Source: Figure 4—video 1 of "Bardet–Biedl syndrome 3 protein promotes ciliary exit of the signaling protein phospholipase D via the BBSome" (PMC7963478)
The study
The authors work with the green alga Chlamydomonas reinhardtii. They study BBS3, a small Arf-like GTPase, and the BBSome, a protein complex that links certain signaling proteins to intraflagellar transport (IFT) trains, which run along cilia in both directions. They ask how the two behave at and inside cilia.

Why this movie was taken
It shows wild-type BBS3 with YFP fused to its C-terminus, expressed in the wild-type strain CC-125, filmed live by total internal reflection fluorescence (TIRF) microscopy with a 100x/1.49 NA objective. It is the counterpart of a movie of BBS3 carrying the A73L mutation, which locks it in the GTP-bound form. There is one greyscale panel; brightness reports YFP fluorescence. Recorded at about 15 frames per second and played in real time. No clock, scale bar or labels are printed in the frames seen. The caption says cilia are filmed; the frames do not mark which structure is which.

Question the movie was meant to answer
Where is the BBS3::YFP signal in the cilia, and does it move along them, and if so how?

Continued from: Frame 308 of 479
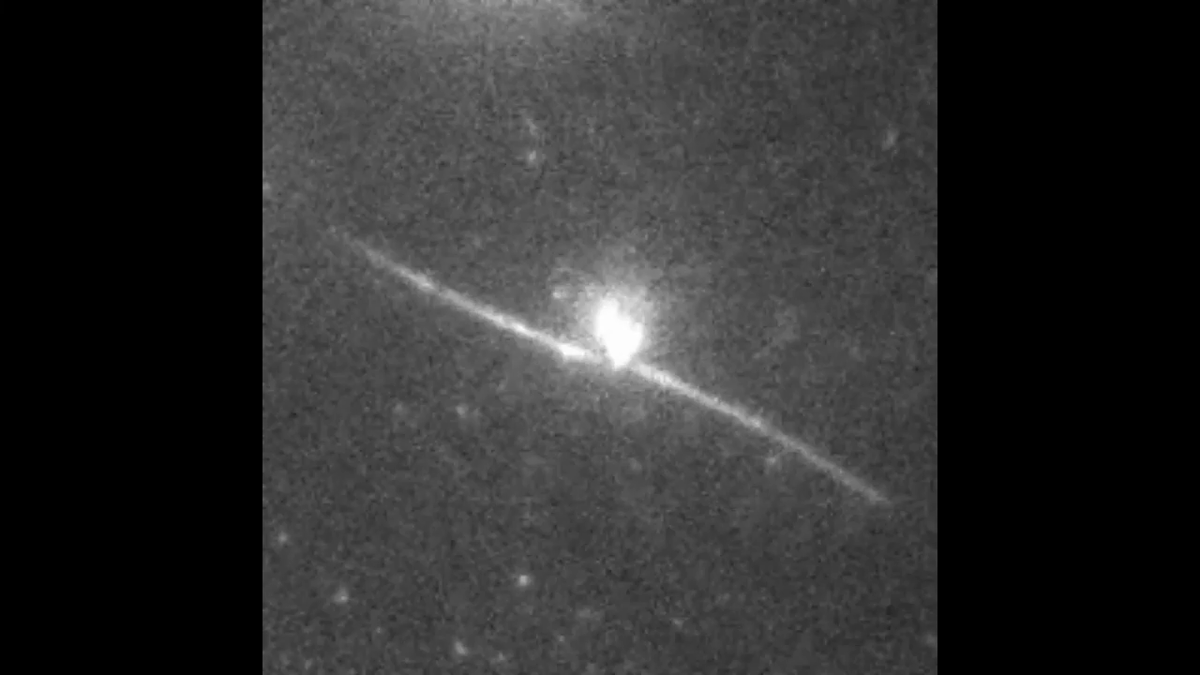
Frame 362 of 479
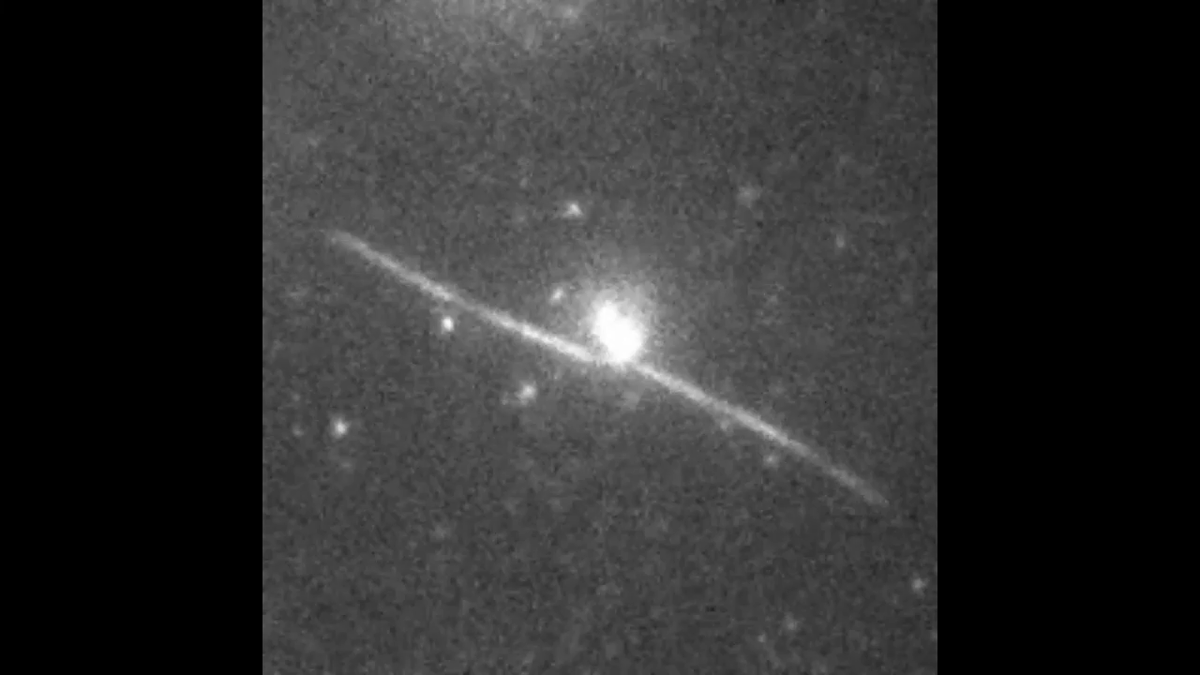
BBS3::YFP builds up a clear proximal gradient in one cilium during these 1.8 s, the strongest there since the opening frames, after two stationary spots near its base have come and gone. The first spot, carried over from the last note, switches off after about 0.1 s. Roughly 0.3 to 0.4 s later another switches on about 1 µm farther out, stays still for about 0.3 s and disappears. This could look like a train leaving the base. But neither spot moves while it is visible, nothing bridges the gap between them, and they lie on opposite sides of the ciliary axis. They are more likely two separate particles touching the cilium than BBS3 departing on an anterograde train.

The gradient that follows is smooth, as expected if BBS3 enters from the cell body or redistributes by diffusion; closer contact of the base with the glass would look similar. In the opposite cilium, BBS3 brightens briefly beside the cell and then evens out, with no traceable path. The BBS3 therefore behaves mainly as a mobile pool, with no directed movement resolved.

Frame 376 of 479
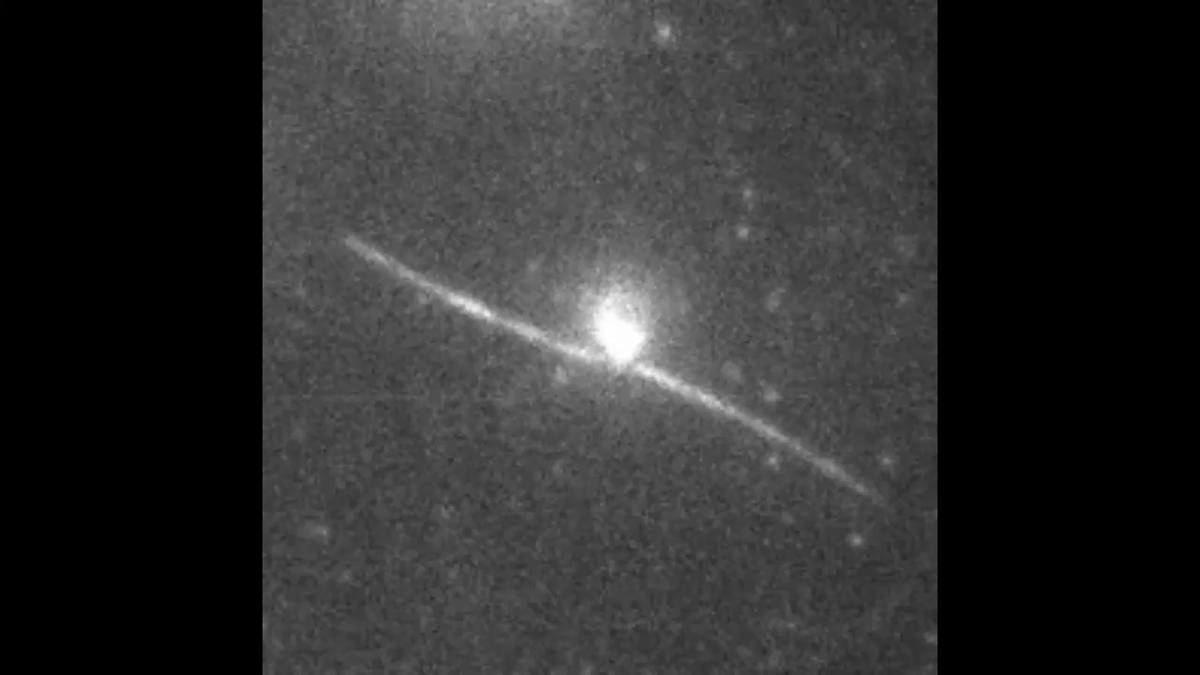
BBS3::YFP concentrates at successive sites along one cilium far faster than a motor could carry a single cargo between them. Over about 0.5 s, a patch near mid-length gives way within about 0.07 s to one roughly 2 µm farther out, implying nearly 30 µm/s. The distal patch persists for 0.1 to 0.2 s, then fades as signal strengthens near the cell, and mid-length is bright again by the end. These are probably separate fluctuations; a speck just beside the cilium may also add to the distal patch.

The speed says something about how BBS3 moves. Micrometre-long concentrations that are lost in under a tenth of a second need diffusion of at least about 2 µm²/s. In other cilia a membrane receptor diffuses at about 0.25 µm²/s (PMC3736543) and soluble GFP at about 3.6 µm²/s (PMC5693955). Much of this BBS3 is therefore probably soluble or only loosely bound to the membrane, although photon noise also shortens the apparent lifetime.

The opposite cilium stays continuously labelled and brightens modestly near the cell by the end, with no traceable path.

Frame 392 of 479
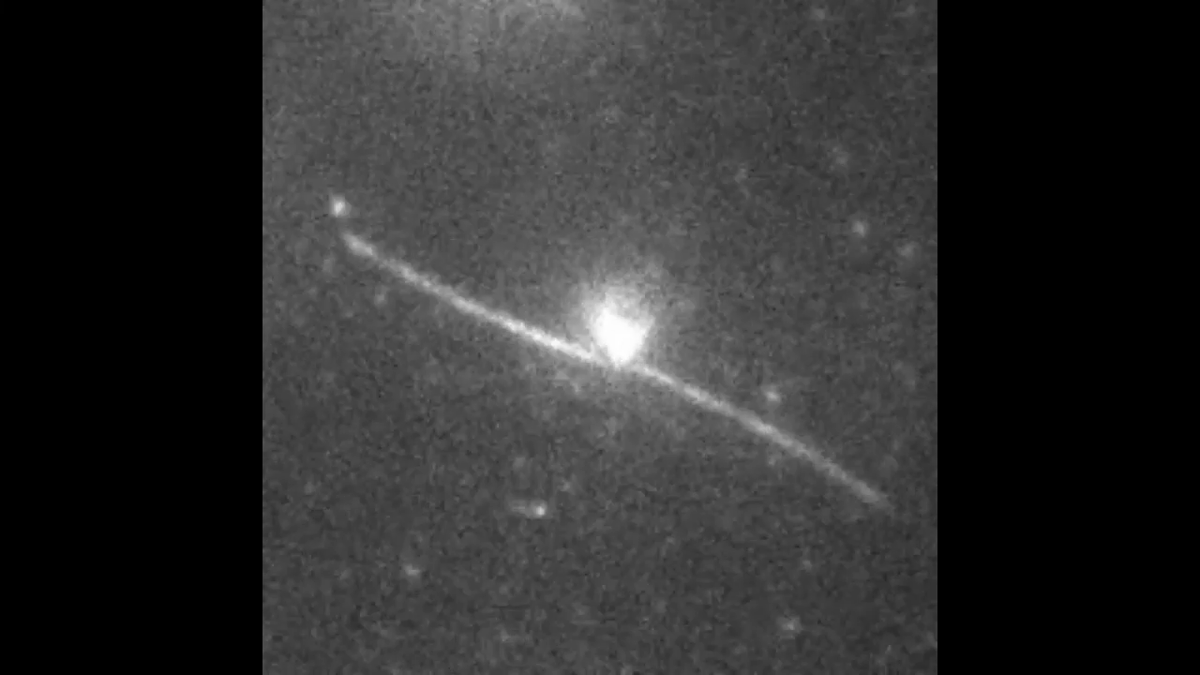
BBS3::YFP spreads out again within both cilia over about 0.5 s, and the two cilia end with opposite changes near the cell. In the cilium where patches had jumped along its length, the mid-length concentration flattens within about 0.1 s. BBS3 signal then strengthens toward the cell, leaving a proximal gradient by the end. In the other cilium, the bright proximal stretch persists until the last 0.1 s or so, then dims while mid-length stands out. A slight rocking of the cell could do this by changing how closely each base sits to the glass, but over longer stretches the two bases do not rise and fall in opposition, so BBS3 redistributing independently in each cilium is more likely.

In that second cilium, a spot near four-fifths of the way out is lost as mid-length brightens. Linking them would need far more than 10 µm/s, too fast for IFT, so a rapidly mobile pool still fits better.

A particle appears about 1 µm beyond one tip. Release of a BBS3-carrying ectosome is conceivable, but no budding is seen and similar specks lie far from the cell.

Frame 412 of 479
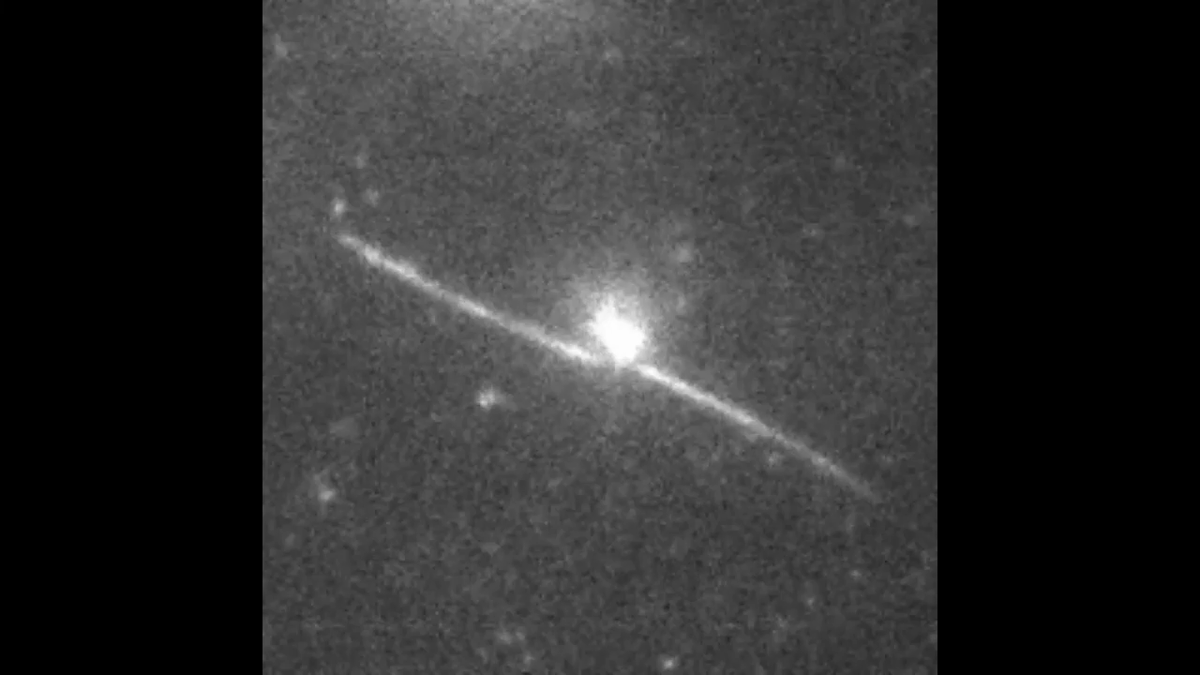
BBS3::YFP shifts again in both cilia over about 0.7 s, reversing the imbalance from the last note. The cilium that had just gained proximal signal stays bright near the cell for roughly the first quarter second. It then evens out, and a distal stretch stands out in the final image. In the other cilium, the proximal half brightens, mostly in the first tenths of a second, and stays bright while the tip fades slightly. BBS3 could be entering one cilium from the cell body and spreading outward in the other. A rocking cell would make the two bases see-saw, but both are bright for part of this interval, so independent redistribution in each cilium fits better.

A short distal segment brightens in the second cilium and is lost within about 0.1 s, leaving no path that would identify an IFT train.

The particle beyond the first cilium's tip flickers but stays put, so it is probably stuck to the glass. Its origin remains unknown, and nothing here shows shedding from the tip.

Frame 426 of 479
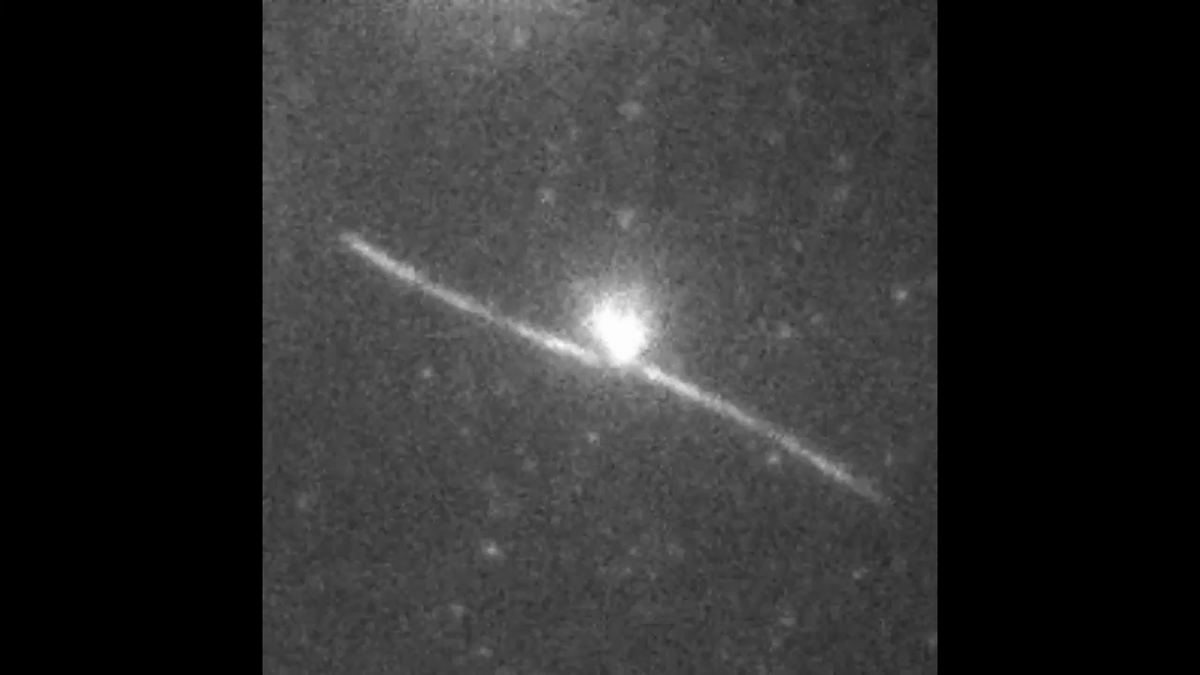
BBS3::YFP redistributes again in both cilia over about 0.5 s, and the two cilia now change in the same sense. Within 0.07 s both are bright toward the cell, and by the end both show more signal distally. A tilt of the cell would lift one base as it lowered the other, so it cannot explain this; fluctuations in each ciliary pool can.

In the cilium that had shown a distal stretch, a broad concentration appears near the cell, evens out within about 0.2 s, and leaves a dim gap a few micrometres from the base with more signal beyond it. Its brightest part wanders without a consistent direction, and the shifts are too quick and the patch too broad to mark a returning train.

In the other cilium, a brighter site just short of mid-length is lost within about 0.07 s, leaving no traceable path.

The particle beyond the first cilium's tip is gone after about 0.1 to 0.2 s, so it either detached or bleached.

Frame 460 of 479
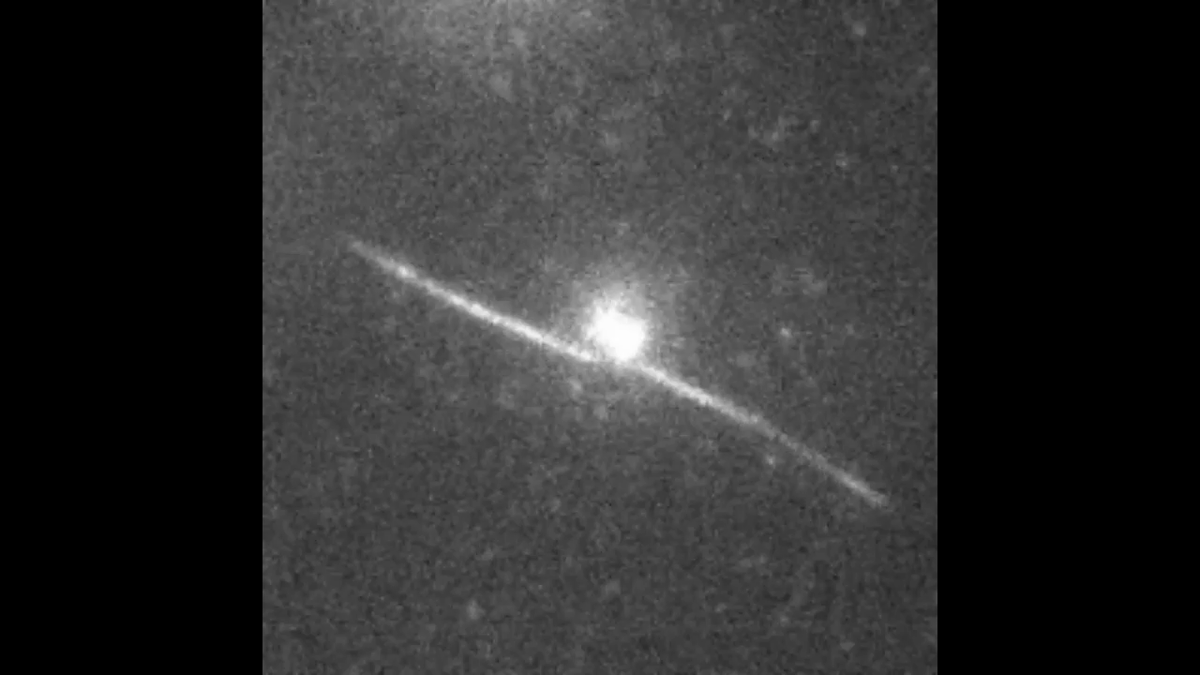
BBS3::YFP again gathers and disperses inside two continuously labelled cilia over about 1.1 s. In one cilium BBS3 is relatively bright about two-thirds to three-quarters of the way out while the stretch beside the cell weakens, and the proximal signal then recovers within about 0.2 s. In the other, bright patches come and go in the proximal half. In places a patch nearer the cell follows one farther out, the direction of retrograde transport, but the steps would need well above the usual 3 µm/s, and patches also reappear farther out, so separate fluctuations in a mobile pool remain likelier.

A bright site about three-quarters to four-fifths of the way out in the first cilium is present in the last 0.1 to 0.2 s, first as a broad stretch and then narrower. It is too brief so far to say whether BBS3 is held there.

The opposite cilium ends with signal near the cell and at its tip, separated by a dimmer stretch, but no cargo is seen crossing to the tip; local lifting from the glass could also dim this stretch.

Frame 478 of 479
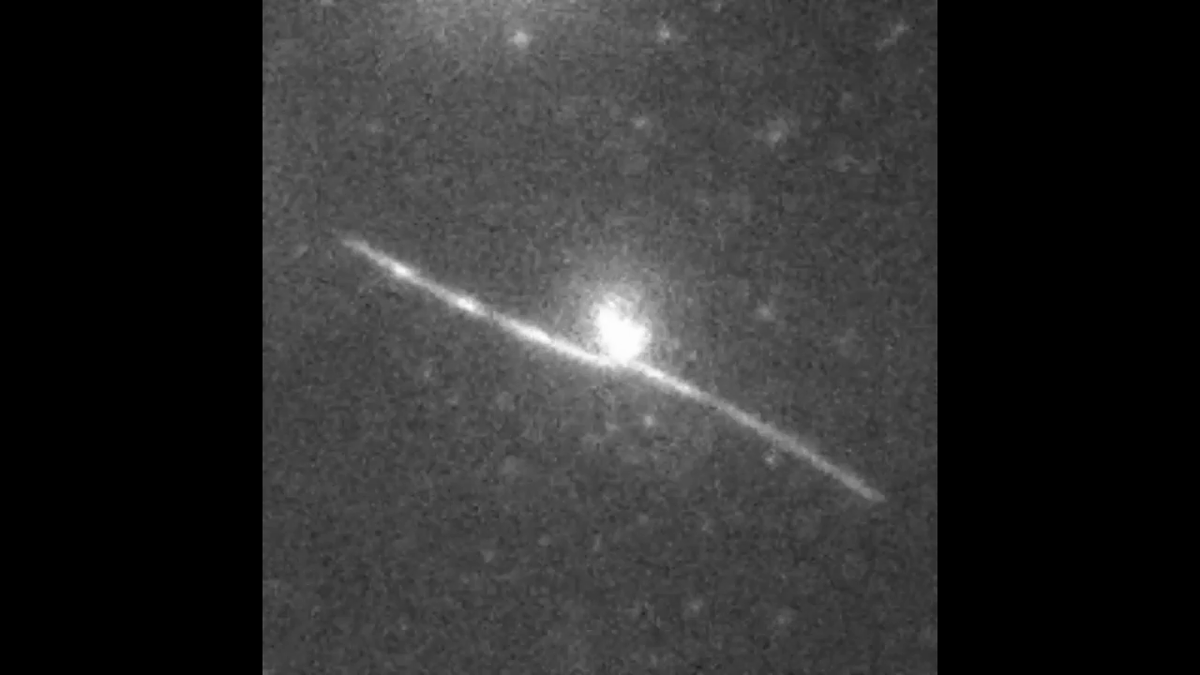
BBS3::YFP gathers at one distal site and holds there while the surrounding ciliary pool keeps changing. The spot about three-quarters of the way out in one cilium sharpens and roughly doubles in brightness during these 0.6 s. It stays within about 0.1 µm and lies on the cilium's axis, unlike the earlier stationary spots, which sat to one side. A moving IFT train would have covered more than 1 µm, so this BBS3 is more likely accumulating in a membrane cluster or on a stalled train, though a particle over the cilium is not excluded. The rest of this cilium is also somewhat brighter than in the preceding seconds while the opposite one is not, either because BBS3 has entered or because the cilium has settled nearer the glass.

A second spot sharpens near mid-cilium in the last 0.1 to 0.2 s, without a shift that would establish transport. In the opposite cilium, the dim stretch fills within about 0.3 s and a proximal gradient remains, consistent with rapid mixing.

By the end, wild-type BBS3 still occupies both cilia in a mobile pool, with an occasional held cluster. No sustained directed path was resolved.

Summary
A *Chlamydomonas* cell holds both cilia nearly motionless against the glass for about 16 s without gliding, so changes along them can be followed. (Each image appears twice in the file, so 479 frames hold about 240 images taken at 15 per second.) In principle, BBS3 could diffuse through the cilium, on its membrane or in its matrix, or ride IFT trains driven by kinesin-2 outward and dynein-1b inward. From the start, BBS3::YFP fills both cilia, usually brighter near the cell. Local concentrations about a micrometre long form and disperse within roughly 0.1 s, while the overall distribution lasts. The proximal excess of each cilium rises and falls slowly by modest amounts: one cilium weakens near its base after about 3 s and is strongly graded again at 11–12 s; the other evens out at about 8–9 s and recovers. Bright spots near one cilium at 8 s and near the base of the other at 10–11 s hold still for 0.3 to 0.8 s, but lie beside the ciliary axis and are probably particles. From about 15.4 s a distal spot on the axis stays still to the end. A rapidly mobile pool with an occasional held cluster fits best.

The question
The movie is clear about location: wild-type BBS3::YFP occupies both cilia from base to near the tip (frames 1, 74, 280, 392 and 478), without lasting accumulation at the tip. It moves, and the movement looks like diffusion: changes are undirected, most are gone within one or two images, and the fluctuations in the two cilia are independent, which argues against rocking of the cell as the main cause. Their speed implies at least about 2 µm²/s, nearer soluble GFP in other cilia (3.6 µm²/s, PMC5693955) than a membrane receptor (0.25 µm²/s, PMC3736543), but photon noise makes this rough and I cannot separate membrane-bound from soluble BBS3. No IFT-like track appears in either cilium when every image is laid out along time. In the same study's BBS5::YFP movie such tracks are unmistakable. Outward trains passing as often as BBSomes do (about 0.6 per second, PMC5703605) and carrying about a fifth of the local signal should have been visible here, and inward ones carrying about a third; weaker ones could be hidden. The A73L counterpart shows a similarly flickering, continuous signal with no obvious train tracks.

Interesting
1. BBS3 is held about three-quarters of the way out for the last 0.6 s (frames 461–478), brightening in place on the ciliary axis. It could mark a growing membrane cluster or a stalled train. Confidence that it stays put: high; in its cause: low. Two-colour TIRF with an IFT protein and a BBSome subunit would separate these.

2. Stationary spots at frames 235–257, 289–311 and 323–331 look like paused or departing cargo, the last two even in an outward order. All lie about 0.2–0.3 µm to one side of the cilium and switch on and off abruptly, as particles do. Confidence that they are not trains: fairly high. Imaging a cell without YFP in the same medium would test it.

3. The ciliary signal shows no sustained loss over 16 s, and one cilium brightens in the last seconds while the other does not. BBS3 may be replenished from the cell body, although weak bleaching or closer contact could explain this. Confidence: low to moderate. Bleaching a whole cilium or its distal half would separate entry from internal mixing; a uniform membrane marker would control for height.

